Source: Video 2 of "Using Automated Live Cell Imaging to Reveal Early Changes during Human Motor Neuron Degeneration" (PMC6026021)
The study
The authors make motor neurons from human embryonic stem cells (H9-Islet1::GFP, GFP driven by the motor neuron gene Islet1), plate them on mouse glia, and follow individual cells in an automated incubator-microscope with and without trophic factors, measuring their shape with image analysis software.

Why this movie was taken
It illustrates the software's morphometric tracking of a single motor neuron. Single panel: grey is presumably the GFP fluorescence, with computed overlays. Yellow, detected neurites; green, detected cell body; magenta, nodes (places on the cell body from which neurites project). A red line also appears; the caption does not explain it, but in Video 1 red marks the cell's trajectory. Images were taken every 6 h for 14 days (10x objective in the methods); 55 frames, no clock or scale bar. The caption does not say whether trophic factors were present or withdrawn.

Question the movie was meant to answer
How do neurite length, node number and cell body size of a motor neuron behave over time, and how well can each be tracked in a single cell?

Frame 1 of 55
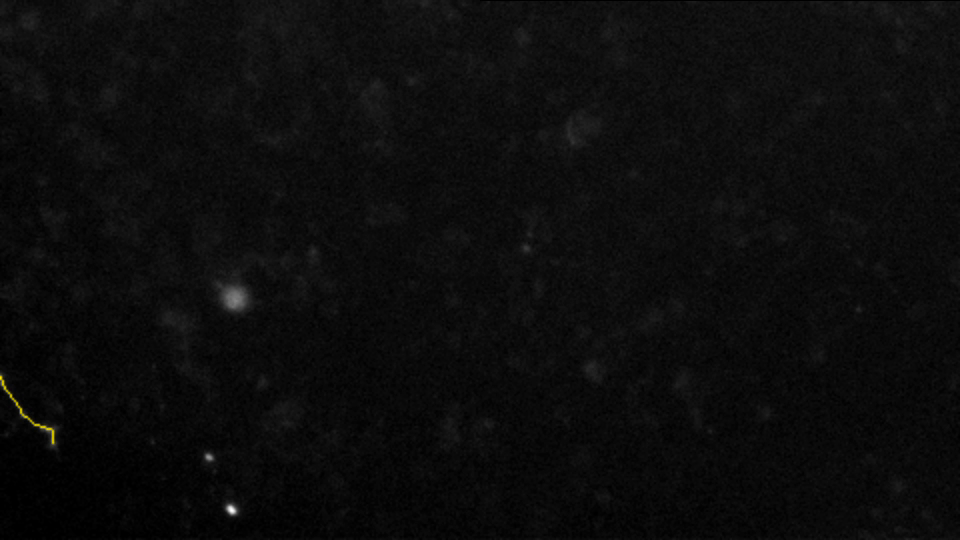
Human motor neurons made from embryonic stem cells are settling on a layer of mouse glia. Islet1, a transcription factor of motor neuron identity, drives GFP, so the reporter marks motor neurons and fills their cell bodies and processes; the unlabelled glia provide a surface and secreted support. A motor neuron's soma makes most of the protein and membrane that motors carry along microtubules into the neurites, where actin-rich growth cones advance or retract. Neurite length, the number of neurites leaving the soma and soma size therefore report growth and health, and trophic signalling normally helps sustain all three. The experiment follows them in one cell for two weeks, though whether this cell has trophic factors is not stated.

At the start, little neuronal structure is visible. The software traces one short neurite entering from beyond the field, so its parent soma is probably out of view, and it marks no soma or node. One round, bright body has no clear neurites and is not outlined: it could be a recently plated motor neuron yet to extend processes, or a rounded, dying cell. The faint patches are probably glial autofluorescence or out-of-focus cells, and the small bright specks perhaps cell remnants.

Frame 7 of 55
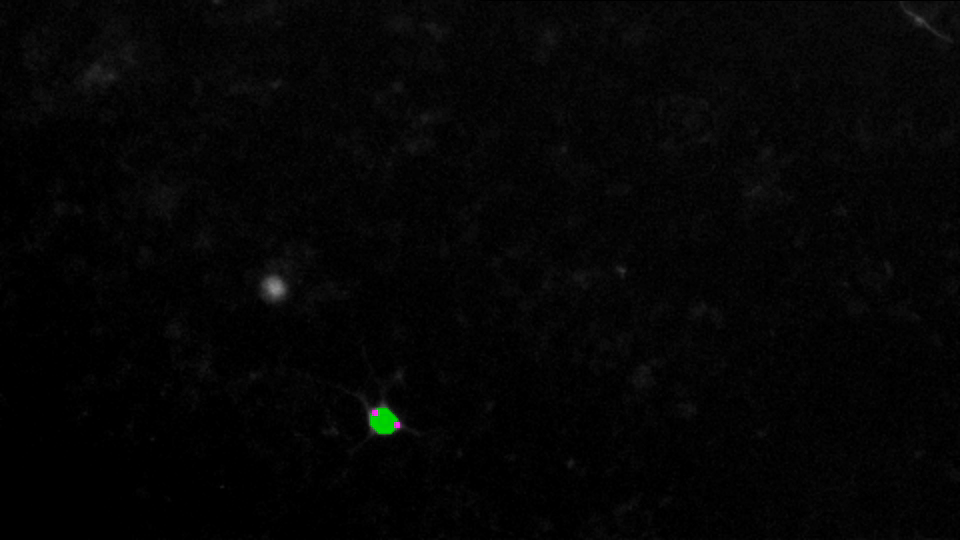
A motor neuron has become established in view and is building its arbor. For roughly the first day no recognisable soma occupied this site; then within one 6 h interval a bright, spindle-shaped cell appeared with a main process. By the next image, at about 36 h, its soma is more angular and sends out about five thin neurites, the longest spanning several soma widths. Growth cones probably drive this outgrowth, with actin advancing the tips and microtubules consolidating the shafts behind. The cell may have migrated in across the glia, risen into focus or raised its Islet1::GFP; 6 h gaps cannot separate these.

The software first traced part of this soma as neurite, and now marks soma and nodes but misses the dim neurites, so it underestimates their length. The round body still has no neurites and looks slightly smaller, which favours a dying cell over one about to extend. Another neurite crosses the far corner, its soma unseen.

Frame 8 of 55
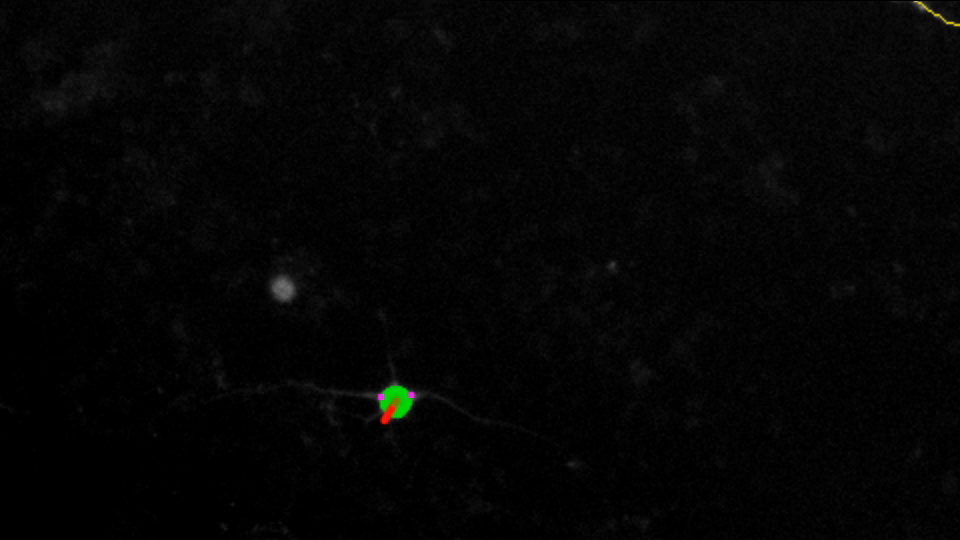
The motor neuron is rapidly extending two dominant neurites from opposite sides of its soma. In 6 h the longer one roughly doubles, to about six soma widths, and its counterpart lengthens several-fold. One of the shorter processes seen earlier, with a bright tip, is no longer evident and has probably retracted, while a thin one persists between the main pair. Selective growth like this probably reflects microtubules and cargo being steered into a few processes; which becomes the axon cannot be judged.

The soma also shifts by about half its width relative to the round body, perhaps pulled by tension along the neurites. The red line joins its former and present positions, confirming a trajectory. This mobility makes migration into view more plausible.

The two nodes match the main neurites, but thinner ones go uncounted and none is traced. The outlined soma is larger, though segmentation may contribute. The round body still extends nothing.

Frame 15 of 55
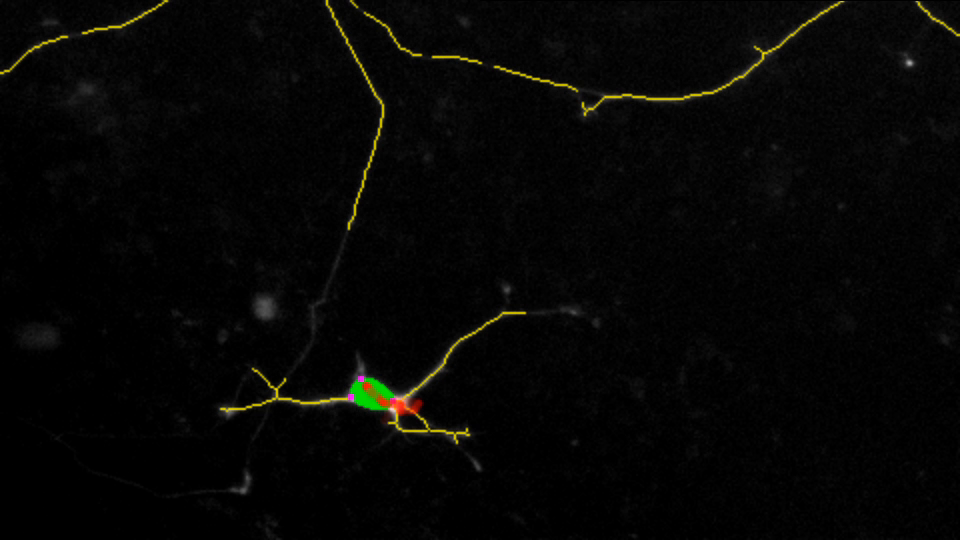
Over these 42 h the motor neuron keeps rebuilding its arbor while axons from other neurons invade its surroundings. Its earlier pair of dominant neurites was not a settled polarity: the process on the side away from the round body lengthened again, then largely withdrew, and a new, thicker neurite now climbs beside it and forks near its tip. A third process extended and shrank to a stub. Microtubules are probably stabilising some branches while others collapse.

A long neurite entered from the near edge, crossed the cell's branched process and ran beyond the field within about a day. It looks like a passing axon, though contact or origin from this cell cannot be excluded. Another axon crossed the far side; its side branch advanced, then retracted.

The soma reversed direction, moving toward its branched process, perhaps under neurite tension. Marked nodes fluctuate around three, and traced length now includes foreign neurites, so it overstates this cell's growth. The round body fades without extending anything, strengthening the dying-cell reading.

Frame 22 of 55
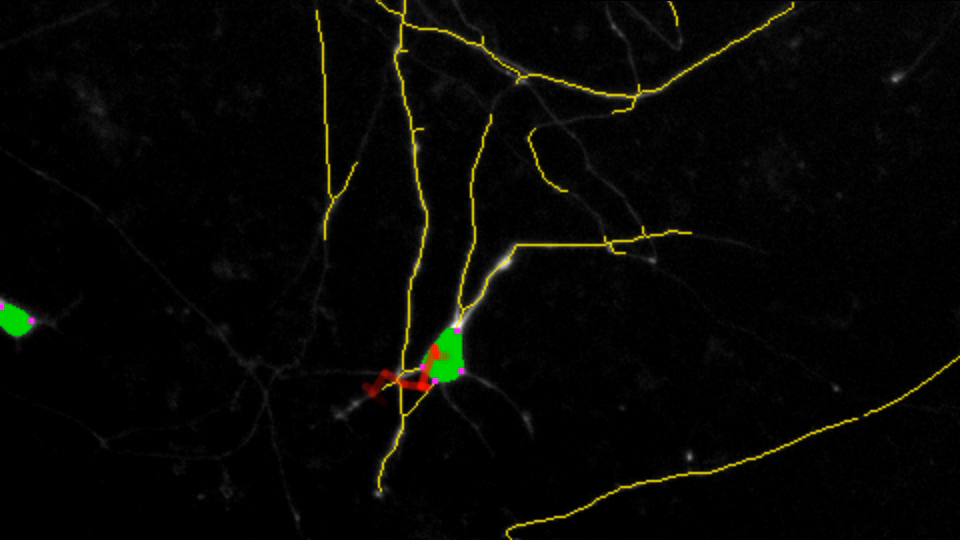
The motor neuron concentrates growth into one trunk after a rival neurite fails. From 90 h a process on the opposite side grows fast, leaves the field by 96 h about six soma widths long, and is as thick as the trunk by 102 h. By 108 h it has thinned over a splayed base as an incoming axon arrives beside it, and by 114 h it is gone. The forked neurite then becomes thick and bright and its two branches lengthen well past their earlier ends, while the soma reverses, shifts about two widths toward it relative to the round body, and elongates along its base. Tension in this trunk, with cargo and microtubules accumulating there, probably explains both, though axon identity remains unproven. New thin neurites still leave the soma.

A second motor neuron emerges at the field's edge: its oval soma, barely visible at 84 h, brightens about sixfold in place by 102 h and sends out a thin process. With its outline little changed, accumulating Islet1::GFP is the likelier cause, though a slow focus change is possible. Several axons cross, one running along the tracked soma to a bright tip beyond it; synapses cannot be inferred.

The round body fades through 108-114 h and is barely detectable by 120 h, consistent with a dead cell clearing or detaching. Four nodes fit the richer base, but traced length increasingly mixes cells and misses thin neurites.

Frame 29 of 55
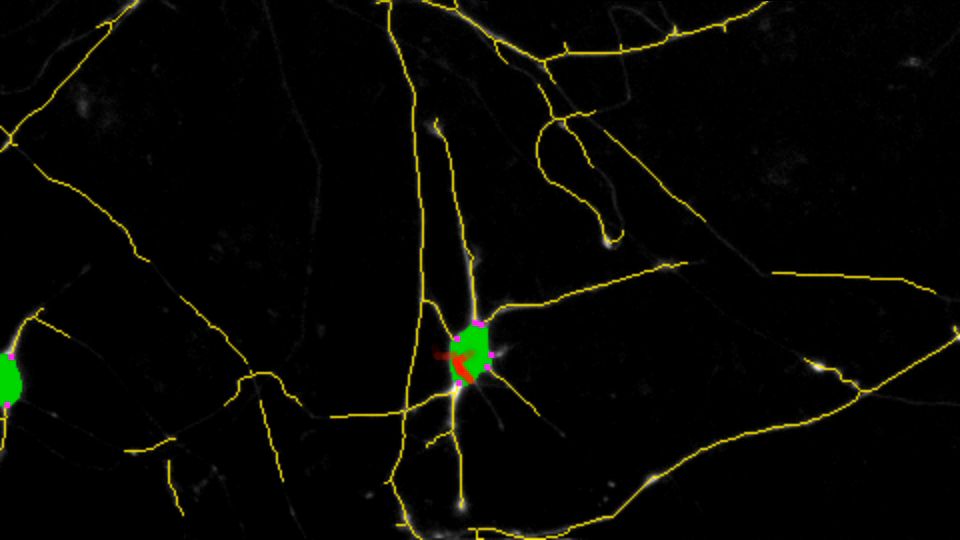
The motor neuron has not committed to its trunk, nor does it abandon it. Between 126 and 138 h both long branches shorten to within about two soma widths. The lateral one stays short for a day, but the other regrows within 6 h, reaching the far fibres again at 144 h, then pulls back to a bulbous tip about three and a half soma widths out by 150 h. As the branches first shorten, a process on the opposite side reaches a neighbouring axon within 6 h, then thickens and straightens, perhaps under tension. It lasts about a day; by 162 h this thick process is gone, leaving at most a thin strand toward that axon, and the cell is radially multipolar. By 168 h fewer strong neurites remain, including two long ones at the trunk site, one of them the regrown branch, and an opposing one with a swollen tip. Probably microtubules and cargo are being redistributed among competing neurites; this turnover alone does not indicate degeneration.

The soma rounds, then elongates again along its main processes, with a net movement of only about half its width. The passing axon's tip has left the field, while the second motor neuron sprouts neurites, moves inward, then returns to the edge.

Nodes rise from four to about eight, then six, reflecting real sprouting plus inconsistent detection of dim neurites; foreign axons still inflate traced length.

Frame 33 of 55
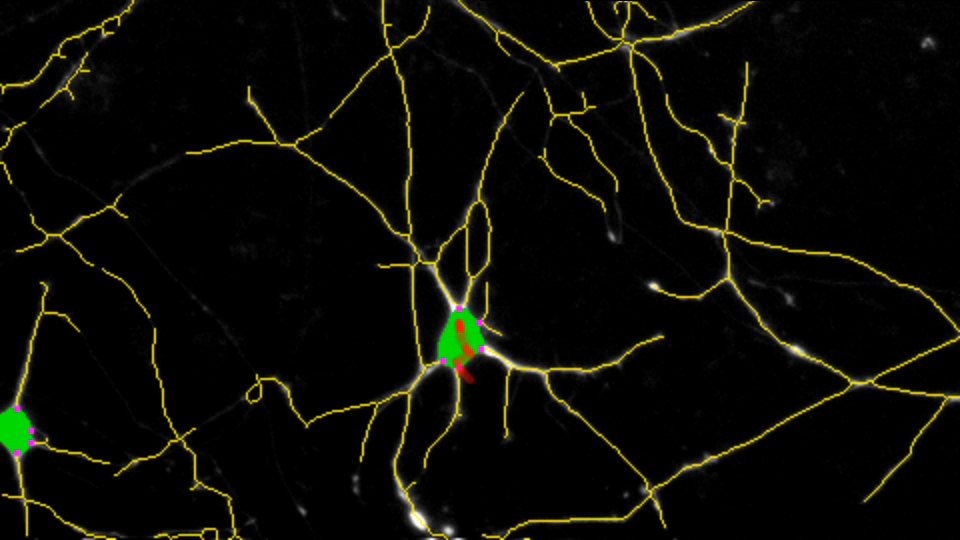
The motor neuron is now strengthening several primary neurites instead of committing to one. On the side away from the former trunk, a thin process seen at 174 h thickens, forks by 186 h and carries several branches by 192 h, probably as microtubules and cargo fill it. A neurite beside the trunk site extends far across the passing axon by 180 h and now meets other fibres, though crossing does not prove contact. Competition continues: the neighbouring lateral neurite shortens, regrows by 186 h, then shrinks to little more than a stub.

The soma drifts only about a third of its width toward the trunk side, perhaps because pulls are better balanced. It shows no shrinkage suggesting degeneration.

More axons arrive, and a blunt-tipped branch near the far edge lengthens rapidly after 186 h. The passing axon gains bright swellings, possibly accumulated cargo or overlapping fibres. The second motor neuron slides along the edge, then moves further into view.

Nodes vary between about four and six, and two neurites now share one, so counts understate complexity; traced length mixes cells even more.

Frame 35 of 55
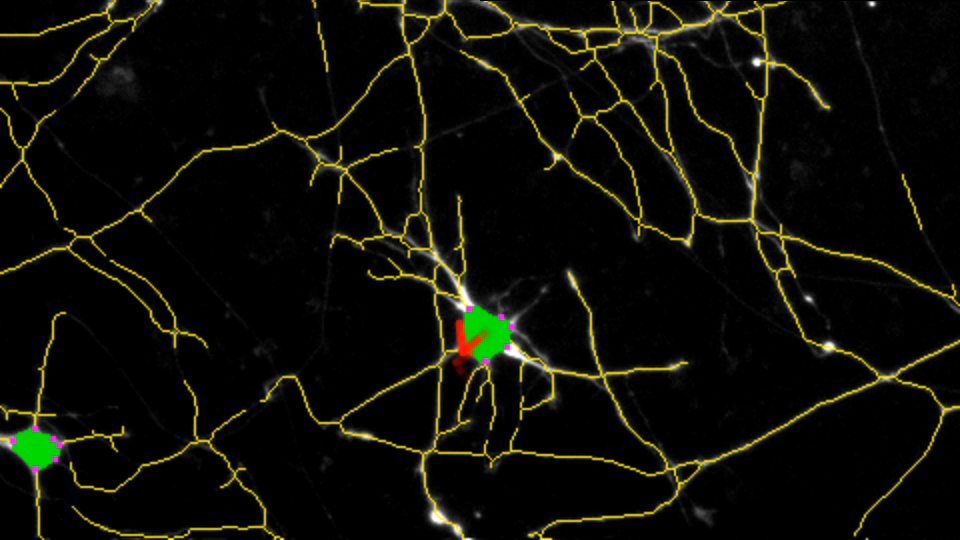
The motor neuron spends these 12 h sprouting and pruning rather than degenerating. By 198 h it surrounds its soma with about ten thin neurites, several new, while the branches on the former trunk side shorten and a thick, blunt-tipped process appears beside them. By 204 h this side carries a bushy, brighter tuft reaching a neighbouring fibre. Probably local actin-driven sprouting is followed by microtubule entry into some branches. The forked opposite neurite keeps its main shaft, but its side branch pulls back from the passing axon by 198 h.

By 204 h new fibres, probably foreign axons, run beneath the soma and across that main shaft; crossing does not prove contact. The axon bundle along the far edge also thickens.

The whole field shifts with the soma, so its real displacement is small and the red track exaggerates it. Nodes rise from five to seven, then return to five although thin, untraced neurites remain: the drop is partly missed detection, not equivalent neurite loss.

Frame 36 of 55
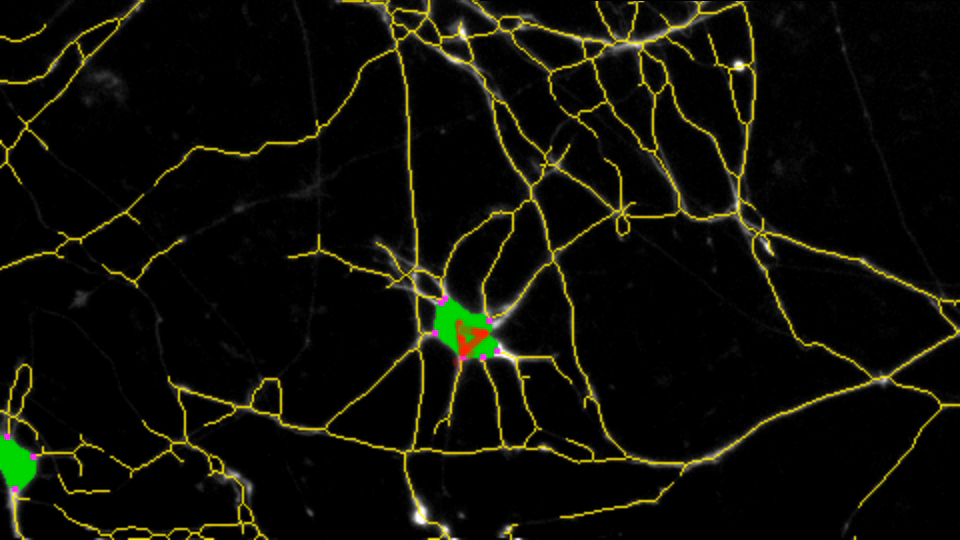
The motor neuron shifts growth again, from its bushy tuft to the sector between the tuft and the opposite neurite. Within 6 h, the thin, bulb-tipped sprouts in that sector give way to one thicker neurite reaching a neighbouring axon about one and a half soma widths away, with finer processes arching beside it. Probably microtubules entered a sprout and cargo followed; contact or tension may now help hold it, although meeting fibres do not prove a synapse. Meanwhile the tuft shortens, splays and dims, losing its link to the neighbouring fibre, and the opposite neurite withdraws along its main shaft.

The neighbouring axon, blunt-ended at 204 h, now runs on to the far fibres, so its tip probably advanced. A short branch at the far edge is gone.

Nodes rise from five to seven, partly because two sit together on the tuft. The soma outline widens toward the new neurite's base, so its apparent enlargement may be segmentation. Most of its displacement is again a field shift.

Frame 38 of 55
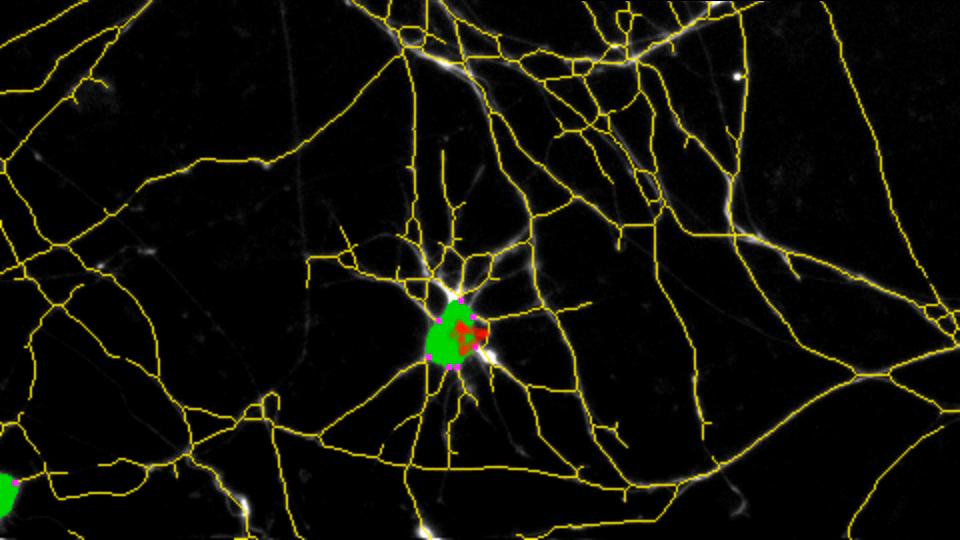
The motor neuron rebuilds growth at the base of its former trunk while still holding an arbor all around. By 216 h a bright process rises there beside the tuft, and the nearby thicker neurite has lost its old root. By 222 h this base splays into several branches, one reaching the neighbouring axon again; whether the old neurite slid along the soma or was replaced is unclear. The opposite neurite regrows toward the nearby bundle by 216 h, so its withdrawal was temporary, then thins beyond a rounded, bright swelling beside the soma. This could be stalled cargo or a thickened base, and alone does not show degeneration. Fine neurites with faint bulbous tips fan out between, probably actin-driven probing.

A foreign process grows down from the far network, nearly three soma widths by 216 h and about one more by 222 h.

The soma narrows, supporting segmentation as the cause of its earlier widening, and drifts with the field. Nodes stay near six or seven, while traced length gains more foreign fibres.

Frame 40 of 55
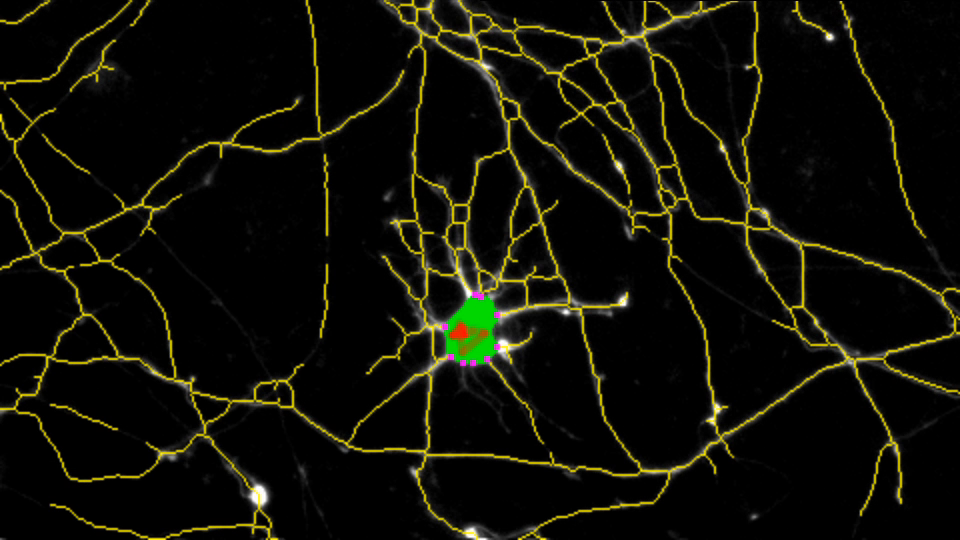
The motor neuron puts growth into one lateral neurite while keeping its radial arbor. This neurite crosses the neighbouring axon and pushes a bright, bulbous tip to more than two soma widths by 234 h, its shaft thickening as a shorter strand appears beside it. A growth cone is probably leading as microtubules and cargo fill the shaft, though a swollen tip can also mean stalled growth. The broader branch that met the same axon nearer the trunk is reduced by 228 h to a faint strand. The trunk base dims, then by 234 h sends up a brighter, branching group. Beyond the persistent swelling beside the soma, only a short process is now evident, so that neurite has probably been pruned.

The descending foreign process reaches the axon bundle by 228 h, and by 234 h carries bright swellings close to where they meet. A second soma leaves view by 228 h; migration or loss cannot be separated.

Nodes rise to about nine, partly real sprouting. The tracked soma does not shrink, and such selective turnover still does not look like degeneration.

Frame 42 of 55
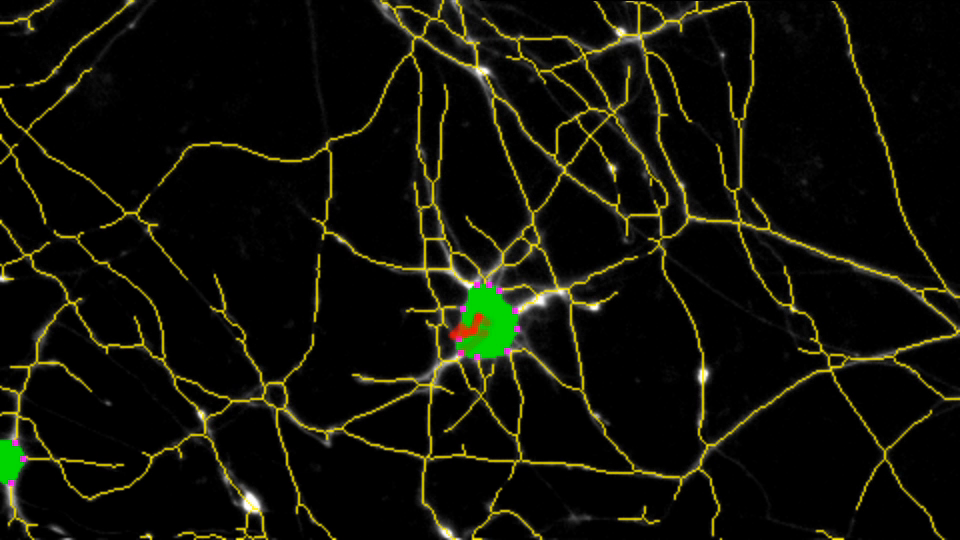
The motor neuron reinforces the base of its lateral neurite rather than extending its tip. The proximal shaft thickens and brightens by 240 h as the tip draws closer to the soma, and the soma moves nearly half its width the same way relative to its surroundings. Tension along the neurite, with cargo and microtubules filling its base, could explain this. From that shaft, a faint, broad process at 240 h becomes a thin branch meeting a farther axon by 246 h.

The swelling beside the soma is no longer separate by 240 h; it has probably merged into the adjoining corner of the soma, and it did not herald degeneration. A branch from the trunk base reaches a distant fibre by 240 h and strengthens, while the opposite forked neurite thickens and gains a blunt-ended branch.

A soma is back at the field's edge by 240 h; if it is the one that left, migration is favoured over loss. Nodes go from nine to eight to about ten. The tracked soma's outline enlarges, perhaps because thick neurite bases are included.

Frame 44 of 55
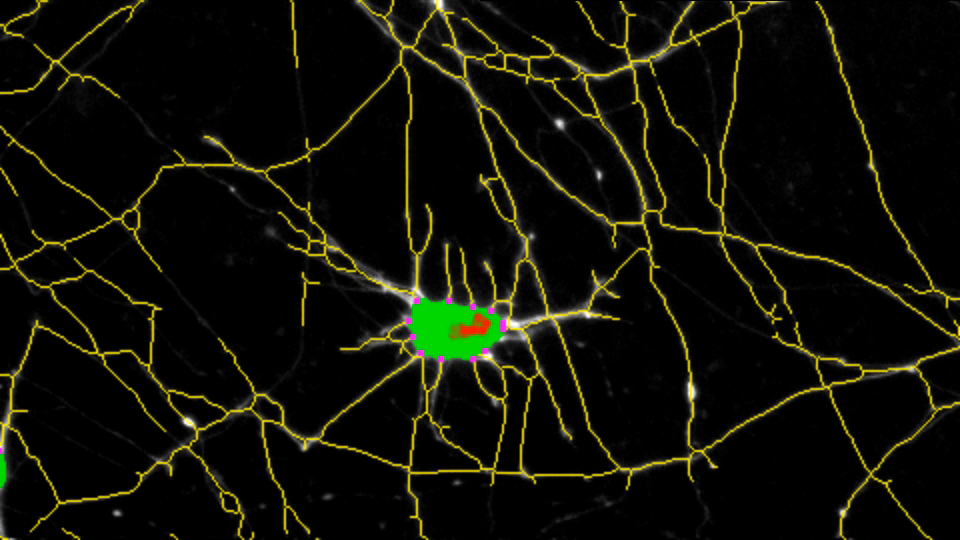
The motor neuron stretches its soma between two dominant neurite systems while its trunk swings outward. At 252 h the trunk base carries bright, steep branches; by 258 h most of that strength lies in a splayed bundle leaning toward the opposite lateral side, with fine strands reaching about two soma widths. The lateral neurite straightens and loses its bulbous tip by 252 h, then thickens again and ends in several short twigs. Opposing tension probably elongates the soma, whose trunk-side end advances about half a width while the other end barely moves relative to its surroundings; included neurite bases may exaggerate this.

The forked opposite neurite brightens along its main shaft by 252 h, then thins. New short sprouts line the trunk side, so nodes dip to about eight, then reach eleven or twelve.

Nearby foreign fibres merge into fewer strands, probably by fasciculation. Bright beads sit on one thin fibre, but beading alone cannot separate cargo from early degeneration. The second soma's near-exit is largely field shift.

